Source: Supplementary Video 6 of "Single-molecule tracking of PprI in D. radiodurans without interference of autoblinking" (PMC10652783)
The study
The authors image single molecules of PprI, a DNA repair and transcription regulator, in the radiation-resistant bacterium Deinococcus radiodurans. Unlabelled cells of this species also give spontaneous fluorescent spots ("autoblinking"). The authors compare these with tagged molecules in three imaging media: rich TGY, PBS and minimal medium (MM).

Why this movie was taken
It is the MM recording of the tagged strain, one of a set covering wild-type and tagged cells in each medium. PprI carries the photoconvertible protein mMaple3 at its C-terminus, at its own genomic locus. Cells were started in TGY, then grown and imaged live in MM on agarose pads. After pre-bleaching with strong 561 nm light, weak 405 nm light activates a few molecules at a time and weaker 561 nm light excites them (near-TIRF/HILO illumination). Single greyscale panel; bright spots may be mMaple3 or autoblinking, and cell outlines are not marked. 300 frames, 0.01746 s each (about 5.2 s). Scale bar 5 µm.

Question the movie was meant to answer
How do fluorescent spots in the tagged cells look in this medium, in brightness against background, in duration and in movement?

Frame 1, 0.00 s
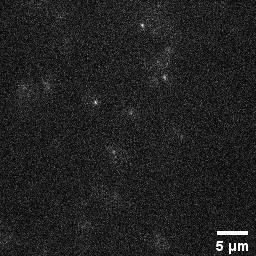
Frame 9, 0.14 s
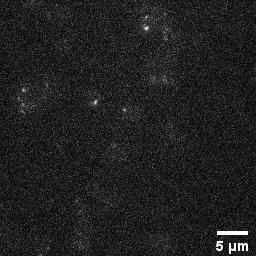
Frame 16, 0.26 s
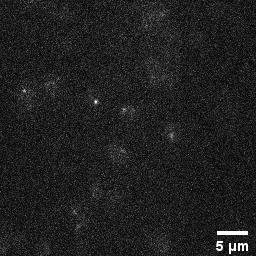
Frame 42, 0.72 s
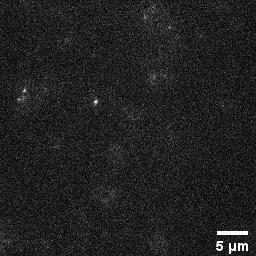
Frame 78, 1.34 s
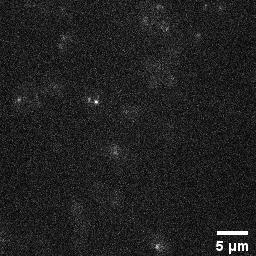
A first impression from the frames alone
Tagged cells in MM give far more detected spots than in other media. The summary reports about 6 spots per µm² of cell here, 2.6 in PBS and 0.6 in TGY for tagged cells, and about 0.25 for untagged MM cells, at one threshold relative to noise. Low autoblinking in MM does not explain a rise in tagged-cell spots. Inference: MM might raise PprI level, the immobile fraction, mMaple3 maturation or photoconversion, or only improve detection by lowering background. One field per condition and differing display scaling make this tentative, and the other movies are not visible here.

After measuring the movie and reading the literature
More spots in minimal medium, cause unproven
In the one field filmed per condition, tagged bacteria in minimal medium do show more flashing spots than in the other media; a darker background and sharper spots explain part of this, and what causes the rest, including any change in the protein itself, was not tested.

The question is whether D. radiodurans carrying PprI-mMaple3 shows more single-molecule spots in minimal medium (MM), and whether that says anything about PprI. The decisive tests could not be run: there are no replicate fields, no 405 nm power or acquisition time for each video, no protein blot and no free mMaple3 control.

What is seen is real. At five times each movie's own noise, tagged cells give 10.25 spots per um2 in MM (n=2170), 2.86 in PBS (859) and 0.94 in TGY (473). All 13 MM cell clusters lie above all 14 TGY clusters, but overlap the nine PBS clusters. The MM spots depend on the tag: at equal noise and brightness, 906 detections against 12 in the untagged MM field.

The size of the gap is inflated. The TGY background is far higher (Fig 2), and a dim synthetic spot is recovered 80% of the time in MM but 22% in TGY. Matching noise to TGY cuts MM to 4.37. MM spots are also narrower. With noise, approximate blur and brightness matched, MM is 2.92 against 1.02 (PBS) and 0.54 (TGY) at a moderate threshold, and 1.04, 0.49 and 0.27 at a strict one. The gap over TGY shrinks from elevenfold to four- or fivefold; over PBS it is two- to threefold. Intervals still separate MM from TGY at the moderate threshold, but not at the strict one, and never from PBS after blurring.

Several results cut against a simple account. A residual over TGY survives matching, and a fluctuation measure that needs no spot detection is 2.6 times higher in MM than TGY, although untagged TGY also scores high. Conversely, one calibration makes MM and PBS equal for the brightest spots, and makes PAmCherry in MM equal to mMaple3. The calibrations disagree, so no absolute density is claimed.

The remaining excess has no tested cause. Activation power is given only as a range, 1.48-3.69 uW, and the authors raise it to hold about one active molecule per cell, so spot number may follow the operator. I favour this at about 55%; more fluorescent PprI in MM stays at about 30%. A larger bound fraction shows no consistent sign (14% of 36 tracks in MM, 25% of 12 in PBS, 14% of 7 in TGY).

The paper reports lower background, better signal-to-background and the tagged-untagged gap, not this density. Floc'h et al. found untagged spots highest in TGY, with large field-to-field variation. What is new is one uncontrolled count, in one field per medium.

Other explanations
1. More, better matured or more readily converted PprI-mMaple3 in MM (about 30%). For: the four points listed against the best reading. Against: PBS overlaps MM after blur; brightest-spot density is equal in MM and PBS by one calibration; the fluctuation signal (166 MM, 82 PBS, 63 TGY) is also high in untagged TGY (83) and PAmCherry (381), though only 13 in untagged MM, so it is not specific. No test separates protein level from activation dose.
2. Larger immobile fraction in MM (about 5%). Tracks of at least 4 frames with D* below 0.11 um2/s at equal noise: threshold 650, 14% of 36 MM, 25% of 12 PBS, 14% of 7 TGY; threshold 900, 33% of 15, 0% of 3, 50% of 4; MM blurred, 8% of 25 and 22% of 9. No consistent rise; too few to exclude one.
3. A few long-lived emitters dominate (about 3%). Ten busiest 4x4-pixel sites hold 20% of MM detections, 39% in PBS, 33% in TGY.
4. Display scaling alone (about 4%). Both calibrations keep MM above TGY at every threshold listed; they disagree on PBS.
5. More autoblinking in MM (about 3%). Untagged MM: 12 detections against 906 at the same noise and threshold. One field each.

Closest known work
Nearest: PMC10652783 (source, opened). Same movies; reports the background drop, signal-to-background gain and tagged-untagged gap. Left as new: only a cross-medium count of tagged spots per cell area from one field each, with no known cause.
PMC6145920 (Floc'h 2018, opened in part). Localisations per um2 per 1000 frames in fixed unlabelled D. radiodurans: highest in TGY, low in washed or MM cells, high variation between fields. Same measure and media; differs in being untagged, fixed, and opposite in direction.
PMC3528736 (opened in part). Medium vitamins such as riboflavin change EGFP photostability; a lead for medium-dependent photophysics, but human cells and a different protein.
PMC7848106 (opened in part). Review citing constant pprI transcript after irradiation; nothing on MM in the passages returned.
PMC10904395 and PMC4374696: search hits, not opened.

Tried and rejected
Noise, duplicate frames, saturation: rejected. Background alone as whole cause: rejected, MM stays 4.6x TGY and 2.5x PBS after noise matching. Immobile-fraction rise: no consistent sign, few tracks. Few dominant emitters: rejected. Lag-1 fluctuation as an arbiter: not specific. My earlier label 'artefact' was withdrawn, because part of the excess survived every match at threshold 650 and the proposed 405 nm cause is inference. My earlier statement that tagged TGY is no clearer than untagged TGY was too strong: bright spots are more frequent in tagged TGY (0.33 against 0.06 at 8x noise; 0.27 against 0.13 at 900, overlapping intervals). A check returned nothing and was rerun as 27. Calibrations disagree by 20-30% between movies, and the published SDs may not come from these exact fields.

